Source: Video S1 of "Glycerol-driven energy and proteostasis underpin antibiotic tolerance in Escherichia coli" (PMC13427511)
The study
The authors compare wild-type E. coli K-12 MG1655 with mutants lacking genes of the TCA cycle or of glycerol metabolism. They ask how stationary-phase metabolism relates to surviving antibiotics, using proteomics, survival counts, flow cytometry and microscopy.

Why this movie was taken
It is part of the single-cell time-lapse work on cells exposed to an antibiotic. Late stationary-phase cells (24 h culture) were put on LB agarose pads containing ampicillin (200 µg/mL), under a coverslip, and kept at 37°C on the microscope. The view is a single greyscale panel inside a white border, apparently phase contrast (100x oil objective); no fluorescence is shown. Black arrows were added by the authors to point out particular cells. The strain is not stated for this video. No clock or scale bar is visible in the frames supplied; the frame interval and the time on ampicillin at the first frame are not given. Cells in these experiments were followed for up to 5 h.

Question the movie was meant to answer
What, if anything, happens to the appearance of individual cells during ampicillin exposure, and how quickly?

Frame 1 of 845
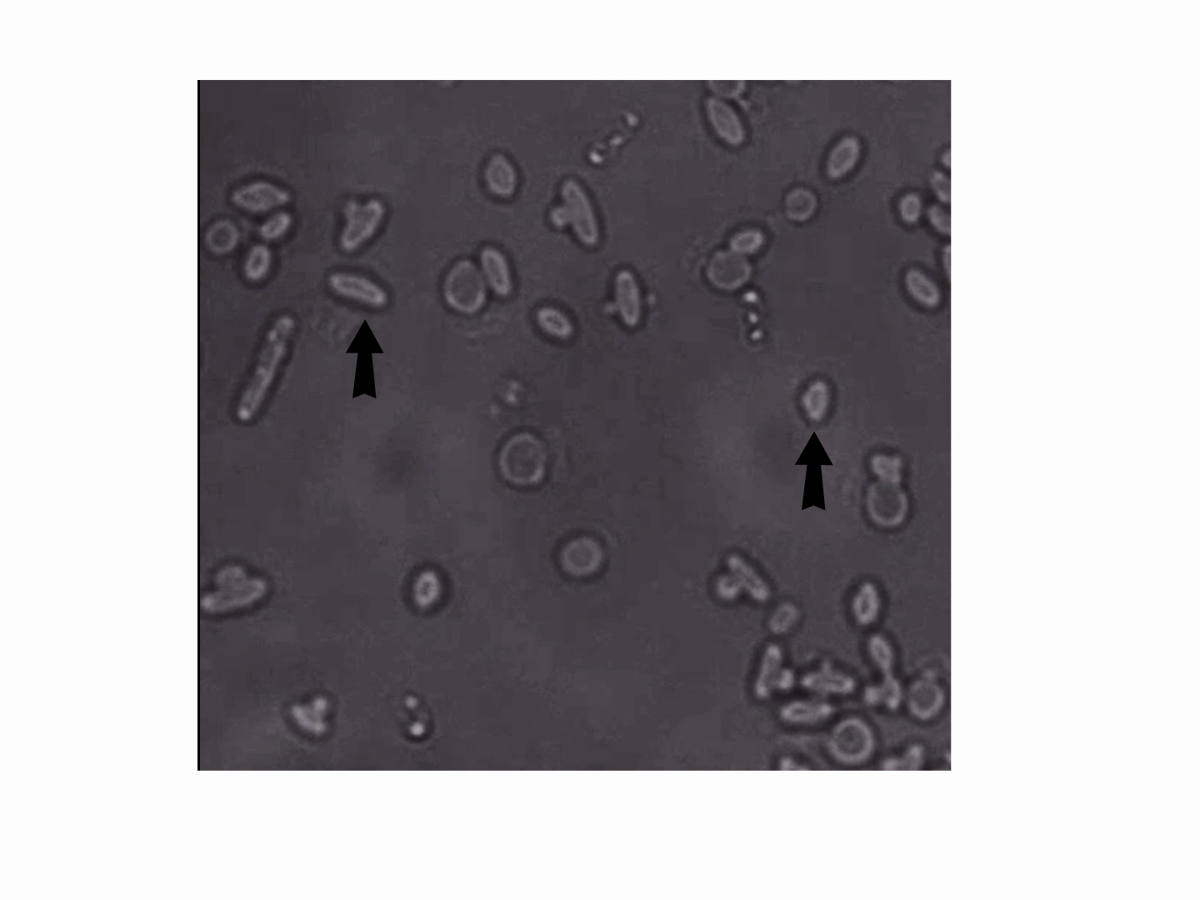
Each E. coli cell holds its turgor inside a peptidoglycan wall, which penicillin-binding proteins extend by crosslinking new strands while hydrolases cut old ones. Ampicillin acylates the penicillin-binding proteins and blocks that crosslinking. In other work the drug also drives a wasteful cycle of wall synthesis and breakdown, so killing depends on growth: a dormant stationary-phase cell makes little new wall and offers little target, but LB at 37°C invites it to resume growth. The experiment asks which cells lose their walls' integrity, and how fast.

The population is already well into damage, so the drug has probably been acting for some time before this frame. Several rods carry a rounded bulge on one flank near midcell, where the inner membrane probably pushes out through a breach in the wall. Others are swollen at the middle into lemon shapes, and some are large spheres, presumably spheroplasts that have lost the wall's shaping force. Rows of granules and faint remnants suggest cells that have already lysed. This spread implies that cells did not wake or fail in unison. The arrowed cells, one a rod and one short and tapered, still have compact bodies without an obvious bulge, but the tapered cell's flank already comes to a small point, which may be a weak spot in its wall. Shape alone cannot say whether they are dormant, tolerant or simply later to fail.

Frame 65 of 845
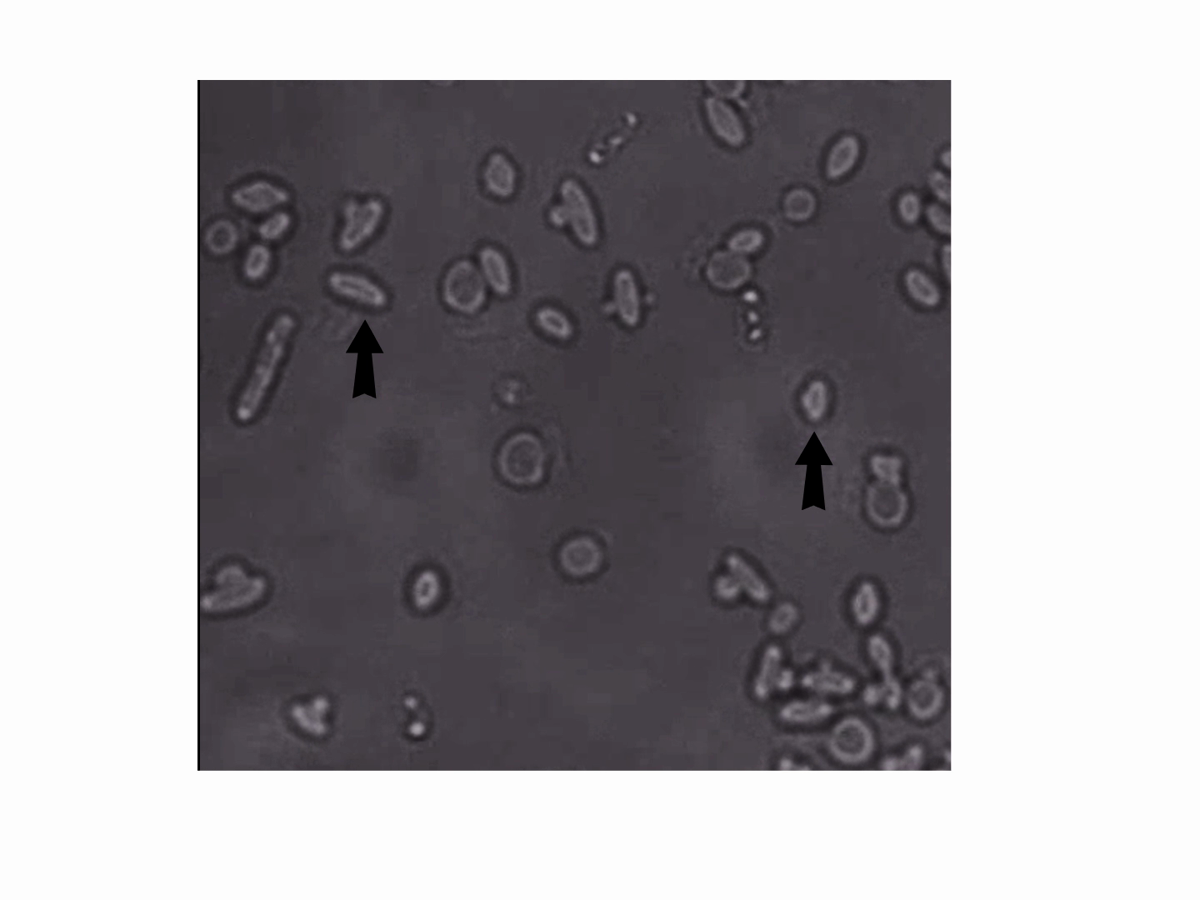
No cell visibly changes its state over this interval: the arrowed rod and the arrowed tapered cell keep their outlines, no new bulge appears, and no bulged cell or sphere bursts. The bulges on the flanks of rods and the large spheres hold their size, so at this sampling these damaged forms are persistent rather than moments before lysis. If the bulges are membrane pushed through wall gaps, the membrane is probably bearing a pressure difference small enough not to tear it. In other work, bulged cells under β-lactams can likewise pause for minutes before they lyse. Some of these cells may instead already be leaky and no longer swelling, which phase contrast alone cannot settle.

The arrowed cells neither elongate nor divide detectably, which fits dormancy, but their bulged neighbours are equally still. Because the frame interval is unknown, this stillness gives no rate and is not yet evidence of tolerance.

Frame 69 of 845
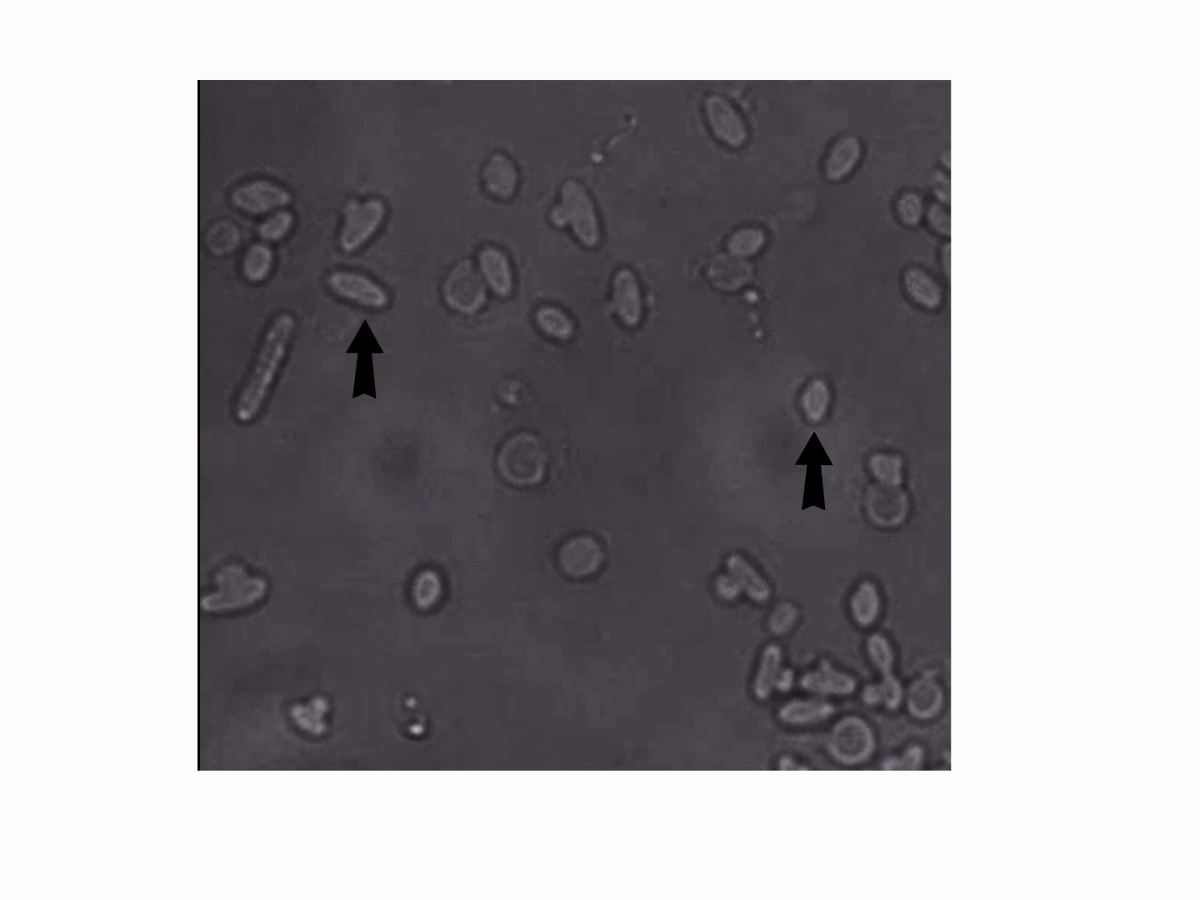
No cell visibly fails across these few frames. The whole population shifts together and returns, and then every cell looks different at once: intact rods lose their bright rims and interior detail, and the spheres and granule rows fade with them. Unrelated cells would not lyse or leak in step, so this is a change of focus and not wall failure.

The lone sphere beyond the bulged rods fades most, leaving only a faint trace in its place. Abrupt rupture would look similar, because a torn membrane lets out the dense cytoplasm that gives a cell its contrast. But a sphere that is already pale has the least contrast to lose, and it fades at the same step as its neighbours, so lysis is not supported here. If these spheres have lost their wall, their low contrast probably reflects dilute cytoplasm or a thin body, which would also make them the most sensitive to focus.

For the same reason, the smoother, slightly fuller outline of the arrowed tapered cell is not swelling. Both arrowed cells remain intact, without an obvious bulge.

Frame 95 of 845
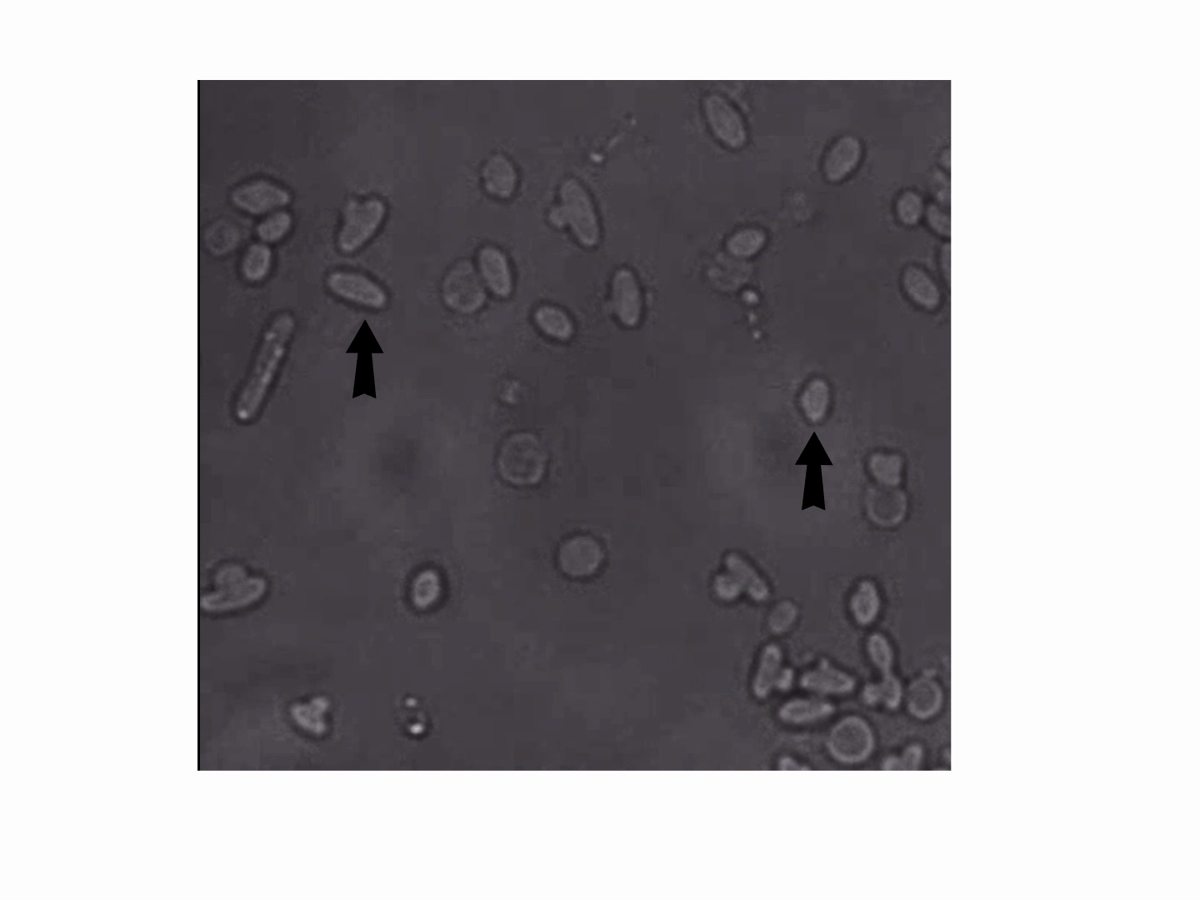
The wall-deficient cells hold their state over this interval: no sphere collapses, no bulge bursts and no rod elongates, divides or gains a bulge. The spheres touching rods, the lone sphere and the free spheres stay pale and poorly bounded, but they do not become steadily paler. Rods and spheres alike remain softer than at the start of the movie, as expected if focus has not recovered.

Slow leakage through a damaged membrane would lower a sphere's contrast progressively while intact rods kept theirs, and that divergence is not seen. These cells are therefore either sealed or had already reached their present state. The mottled interior of the sphere beside the upper rods could be uneven residual cytoplasm, though soft focus makes it hard to read.

The arrowed rod is unchanged. The arrowed tapered cell keeps the small point on one flank, which is too little to call a bulge.

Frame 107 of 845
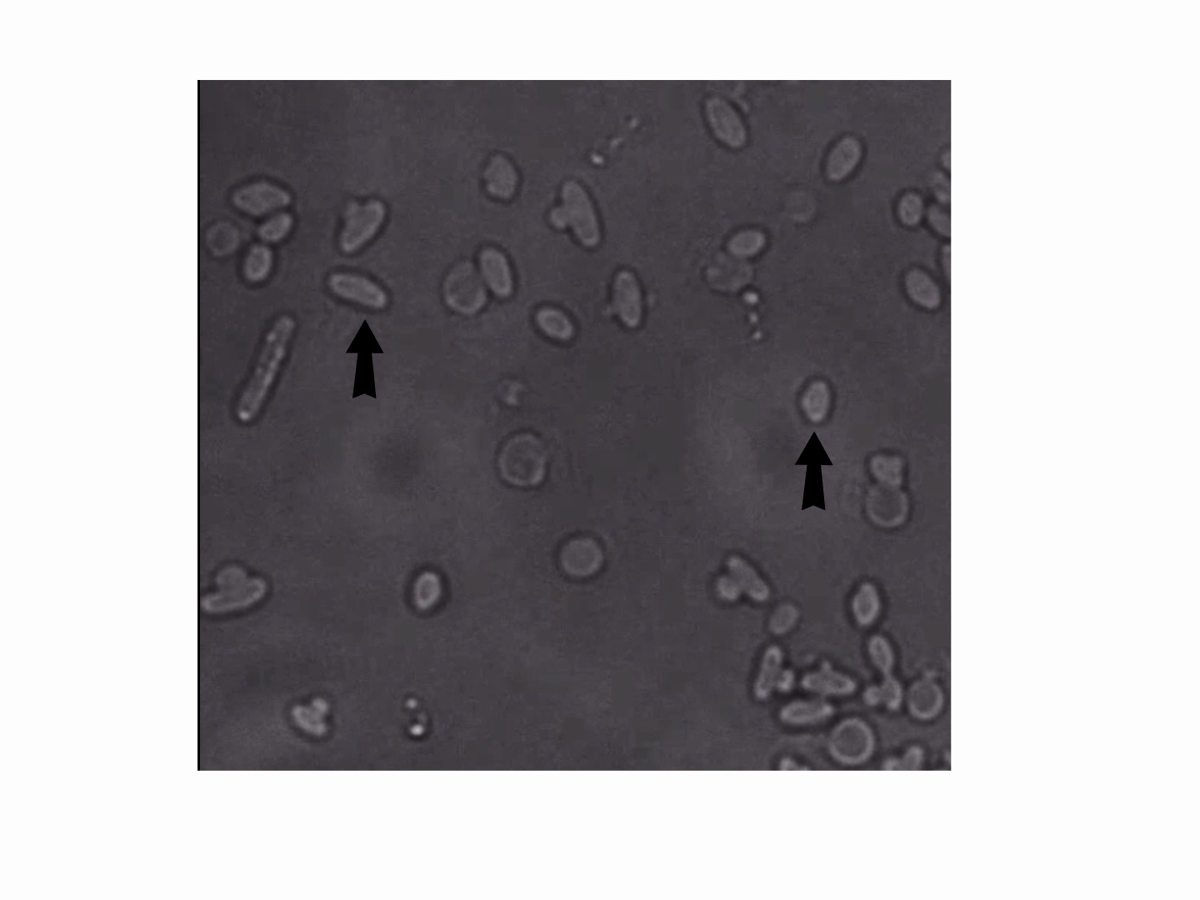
The population holds its state over this interval: no bulge bursts, no sphere disappears, and no rod elongates, divides or gains a bulge. The pale spheres beside the upper rods briefly blur further and then partly regain their outlines, as do the intact rods around them. Lost cytoplasm would not return in this way, so image sharpness accounts for the fading.

The spheres still differ from one another. Some are pale with patchy interiors, while the lone sphere below them stays evenly filled. The patchy ones may be ghosts that had already lost much of their contents, with membrane and residual cytoplasm held together, whereas the filled one may still have a sealed membrane.

Both arrowed cells keep their shape. The tapered cell's pointed flank has not progressed, so it gives no sign yet of wall failure.

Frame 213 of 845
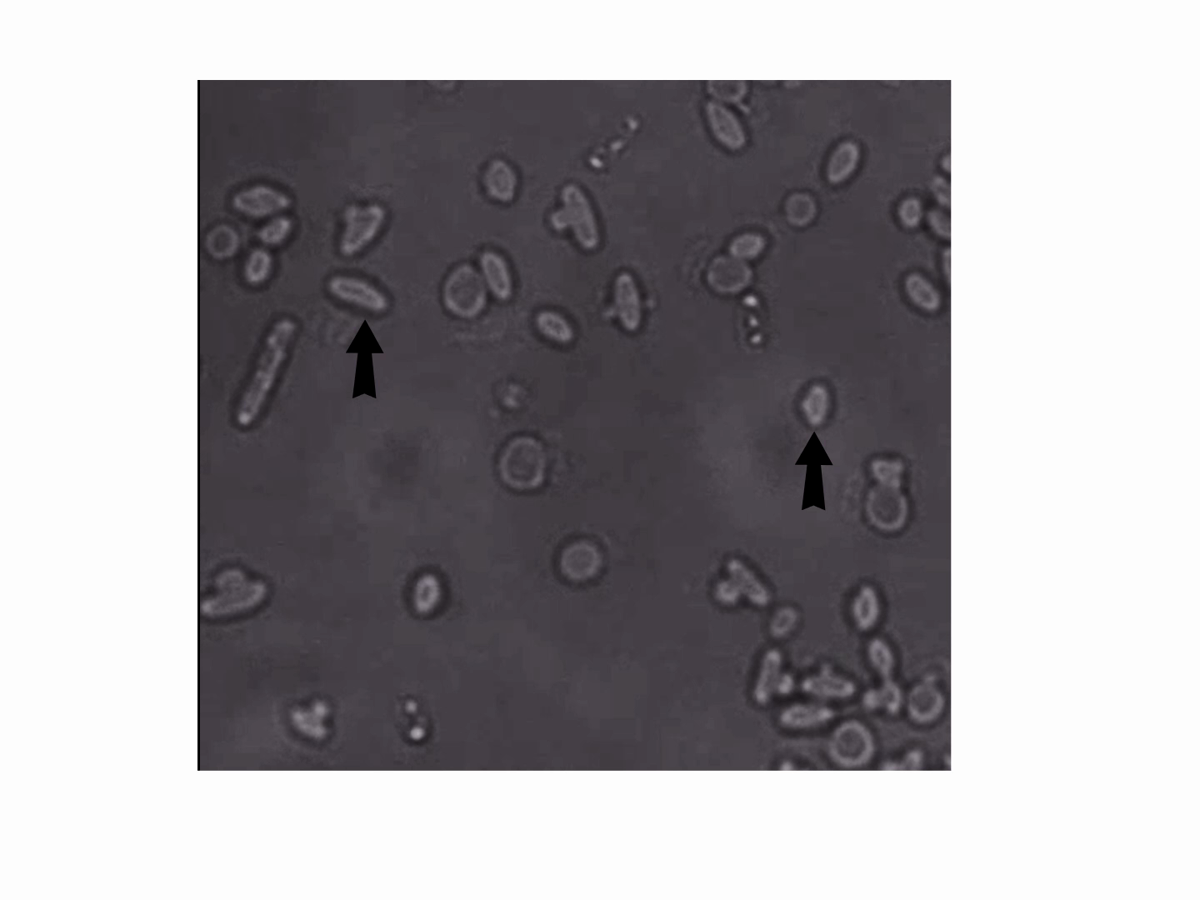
The wall-deficient cells keep their envelopes over this interval: no sphere bursts and no bulge tears. The pale spheres beside the upper rods, the lone sphere beyond them and the one in the left-hand cluster regain crisp, continuous outlines by the middle of the interval, at the same size as at the start of the movie, and then stay steady. Rods sharpen at the same time, so focus is the cause; a leaking or burst cell would not regain its contents.

Closed outlines without lysis suggest that osmotic stress is balanced, perhaps because the spheres are sealed but no longer swelling, or already permeable. Viability remains unknown.

The arrowed rod keeps its length and shows no bulge. The arrowed tapered cell again shows the small point on one flank that it has had since the first frame. It could mark a local weakness or a bend in the wall, but it is no larger than before, so it is not a new or growing breach.

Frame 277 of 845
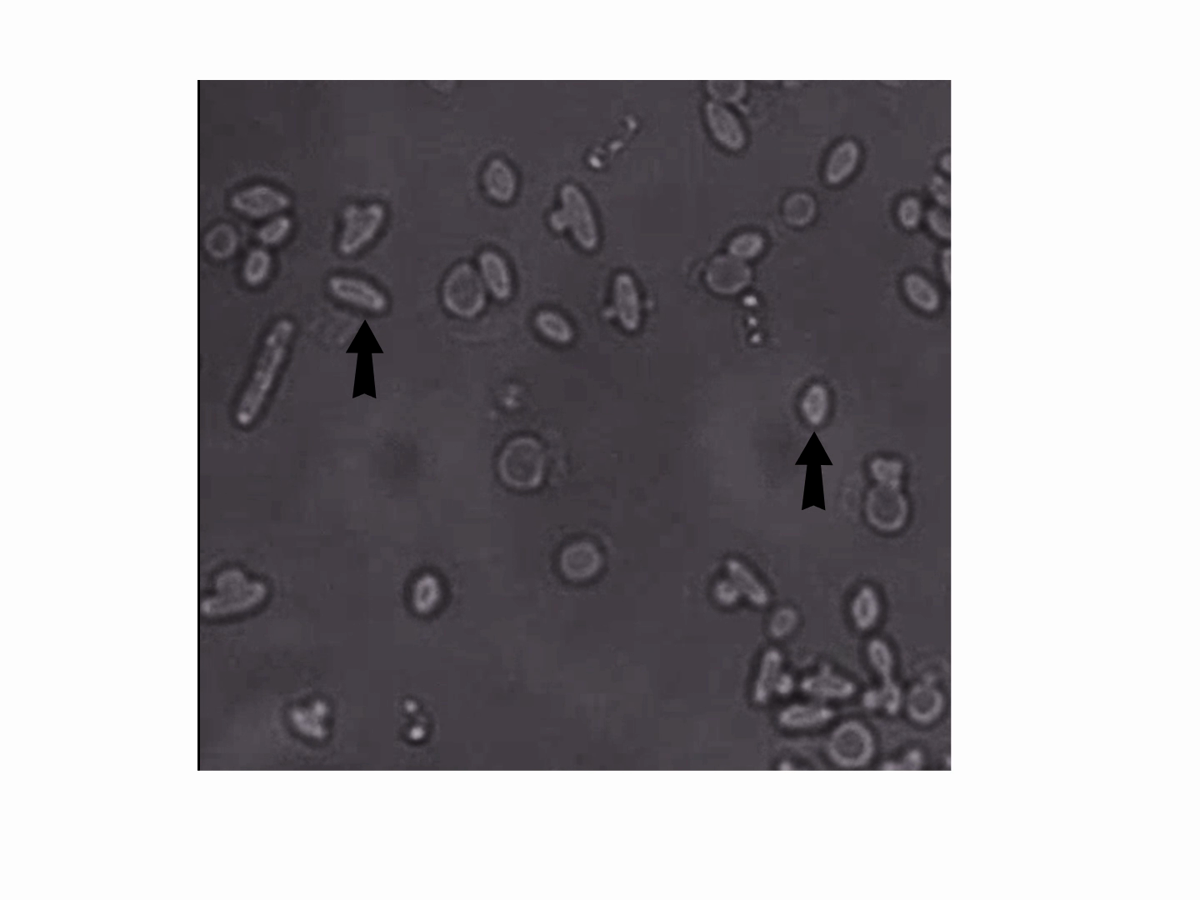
The damaged population stays arrested: no sphere bursts, no bulge tears, and no rod visibly elongates or divides. The large spheres keep their size and continuous outlines, so they show no sign of net water influx. That fits either a sealed, osmotically balanced membrane or one already too leaky to build pressure. The long rod with a granular interior is equally static, as expected if it has stopped growing or is dead. The bulged rods, including the one above the dense lower cluster, also keep their outlines, so the membrane outside the wall is not visibly expanding.

The arrowed rod remains the same length and without an obvious bulge. The arrowed tapered cell keeps the small point on one flank, unchanged. If that point is a weak place in the wall, the wall is still containing the membrane there. Neither cell's stillness distinguishes tolerance from death.

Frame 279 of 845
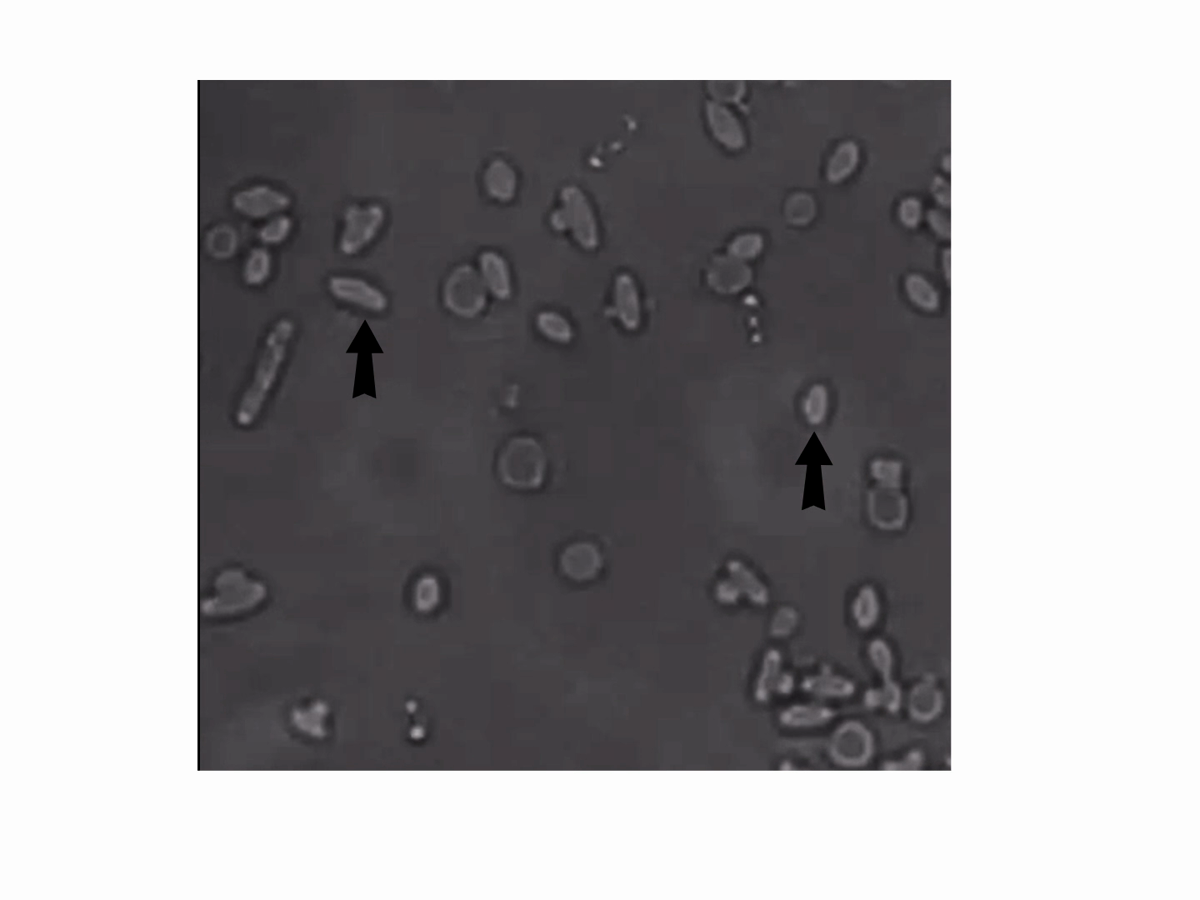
The cells do not visibly change state across these two frames: every sphere, bulged rod and granule row keeps its place and size, and none lyses, elongates or divides. Nearly all cells lose interior texture and edge sharpness together, including intact rods and old debris. Unrelated cells would not change in step like this through wall failure or leakage, so this is an image-quality step.

The arrowed rod stays intact. The arrowed tapered cell keeps its pointed flank through the loss of sharpness, so the point belongs to the cell's outline, though nothing yet shows membrane passing through it.

